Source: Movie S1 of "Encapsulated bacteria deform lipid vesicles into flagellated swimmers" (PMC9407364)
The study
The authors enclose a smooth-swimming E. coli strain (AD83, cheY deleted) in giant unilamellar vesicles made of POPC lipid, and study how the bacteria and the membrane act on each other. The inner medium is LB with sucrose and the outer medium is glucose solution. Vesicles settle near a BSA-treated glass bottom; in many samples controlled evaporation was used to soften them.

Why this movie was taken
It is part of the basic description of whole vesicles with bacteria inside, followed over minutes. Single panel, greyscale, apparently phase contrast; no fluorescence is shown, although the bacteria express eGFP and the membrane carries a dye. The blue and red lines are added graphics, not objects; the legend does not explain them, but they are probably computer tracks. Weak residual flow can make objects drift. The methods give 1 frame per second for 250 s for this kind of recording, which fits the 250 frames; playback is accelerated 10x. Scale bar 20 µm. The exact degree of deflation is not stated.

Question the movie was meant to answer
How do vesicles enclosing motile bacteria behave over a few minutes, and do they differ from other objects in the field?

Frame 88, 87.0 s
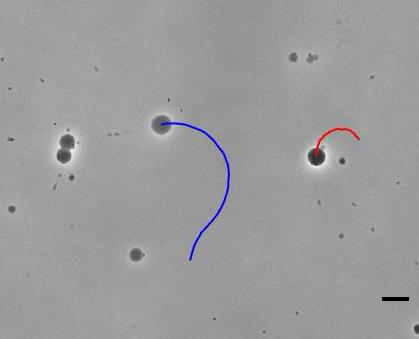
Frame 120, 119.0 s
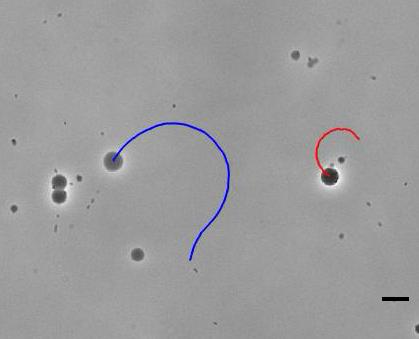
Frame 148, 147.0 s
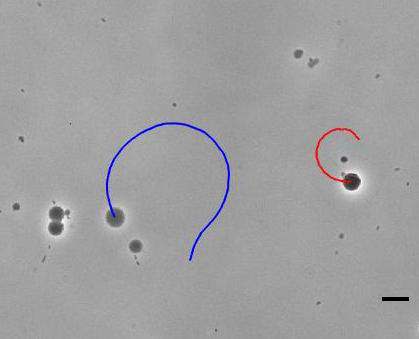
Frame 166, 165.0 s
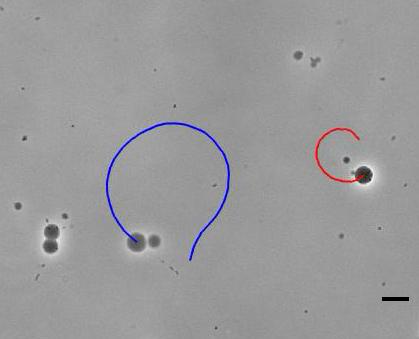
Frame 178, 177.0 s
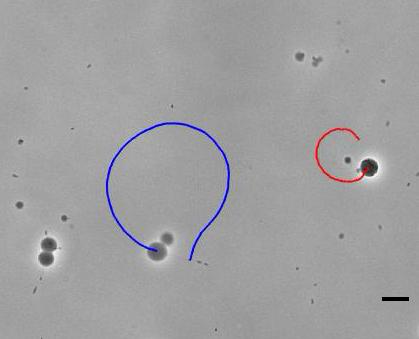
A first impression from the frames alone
Two different bystanders are kicked backward as the leading row passes, which maps thrust to the row and suggests a puller-type flow. Seen: the neighbour first drifts about 4 µm toward the arriving row, then moves about 6 µm in 3 s against the row's travel as the cells overlap it. Later it is pushed forward when the vesicle body arrives. The other small vesicle also moves about 4 µm backward as the same row passes. Established: a free E. coli is a pusher, with thrust behind and drag in front. Inference: with thrust at the front and the load about 38 µm behind, the composite should be a long puller dipole. The toward-backward-forward sequence fits this, and the backward phase suggests that force reaches the outside fluid through the tube.

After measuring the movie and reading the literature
Bystander vesicles jerk backward when a towing tube brushes past
In two of two encounters in one movie, a small object touched by the bacteria-filled tube that tows a vesicle was displaced backward by several micrometres; one of the two was also beside another swimming vesicle pair, and the flow around the swimmer was never measured.

The decisive test of a puller flow, tracer motion several micrometres from row and vesicle, cannot be run on this movie. What can be checked is how two bystanders moved.

A vesicle is towed by two bacteria in a thin membrane tube, 33-38 µm in front of its centre; the paper's Fig. 2A shows the same vesicle. Backward displacement occurred in two of two encounters with this row. The pale neighbour, previously quiet, moved 3.4 µm to the row's side and 2.6 µm backward in frames 141-145, then 4.0 µm backward and 8.1 µm sideways by frame 150, and later forward before the vesicle body. The small vesicle moved back about 7 µm over frames 94-111, but beside another swimming pair. Fixed and remote objects showed no jump.

The cause is nearer to touch than the reader supposed. The lead cell reaches the neighbour at frame 143. At frame 147 the two cells sit side by side at its rim and the row is shortened by about 5 px, then straight again, so the tube was bent round it. Attraction before touch is clear only in the last step, at a gap near 3 µm, and passes quiet drift in three of seven windows tested. The small vesicle deflects the lead cell on touch at 107-108, and its earlier backward motion began with the row over 18 µm away, so the pair probably contributes.

A simple shove should send the neighbour forward; it first went toward the row and backward. A near-wall point-force model with the paper's force per cell has the right sign and size for it before touch (0.85 of expected, null SD 0.20). Other fits went against the model: over the full passage of the small vesicle correlation is only 0.19-0.28, the row explains none of its motion in frames 107-118, and some amplitudes are about twice expected. The towing vesicle's brief rise to 1.83 µm/s is little above its earlier 1.69.

Local backward thrust by the tube, mostly in touch, is therefore the best account, at about 60%. The mechanism of force transfer is not seen. The puller label follows from mechanics, since the paper puts thrust in front and drag behind, but the kicks do not test it, and any moving sphere would give the forward push.

The paper reports the thrust and its location; in the parts read it does not mention the bystanders or the flow. Nearest opened paper outside it is PMC5916950, a front rod dragging a sphere. Other movies hold no comparable encounter in the frames viewed.

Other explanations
(1) Far-field puller dipole as main cause of the kicks, as proposed: about 15%. For: thrust in front and load behind give a contractile pair by established mechanics; signs match for B. Against: no flow measured beyond contact range; the tube's near field alone gives the same signs, so the rear half is untested; C's full track does not fit.
(2) Purely steric shove, with the row sliding round an obstacle: about 15%. For: overlap, bent row, deflected lead cell, and B's large sideways motion of 8.1 µm, which contact could give; C's sideways motion near touch is also away from the row. Against: B first moves toward and backward.
(3) Brief membrane adhesion pulling B along: under 10%. Not tested; row and B are separate by frame 148.
(4) For C, the pair beside it: likely contributor. Over frames 94-106 a pair model alone explains 0.71 of C's velocity, V's row 0.42, both 0.84; but amplitudes are 3.2-4.6 alone, and the pair model explains only 0.19 (frames 60-93) and 0.28 (107-118), so it is a weak model.
(5) Free swimmers, drift or tracking error: not supported. A free cell passes B at frames 132-136 without a jump; remote objects show none.

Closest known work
Nearest opened: PMC9407364 (source; text read): same system, leading tube with membrane-wrapped flagella makes the thrust. Left as new: what happens to bystanders touched by that tube, in two encounters. PMC5916950 (opened by keyword passages): a front rod drags a sphere near a wall, called a puller, with point-force simulation; magnetic, and no bystander displacement in the passages read. Not opened, listing only: PMC13086583 (E. coli as force and torque dipole, powering discs), PMC4932553 (motile bacteria transporting liposomes), PMC11509676 (far-field flow versus contact in colloid displacement by bacteria, the same ambiguity). The search listings (titles and abstracts only) show no report of bystanders displaced by tube-towed vesicles.

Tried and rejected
First tracker of V and the pair locked onto wrong positions and was replaced; two V trackers then agreed within about 0.5 px in the listed frames where both ran. C's track jumps to another object at about frames 126-129 and is not used after 126. Pusher and puller fits are exact mirror images, so only sign is informative. Fits including contact frames (B 128-149: amplitude 0.70 or 1.57 depending on assumed height) are not used, as point forces are invalid in touch. Pair-plus-row fit for C rejected for amplitude. The red-tracked vesicle and its central neighbour were viewed; no row crossing was seen.

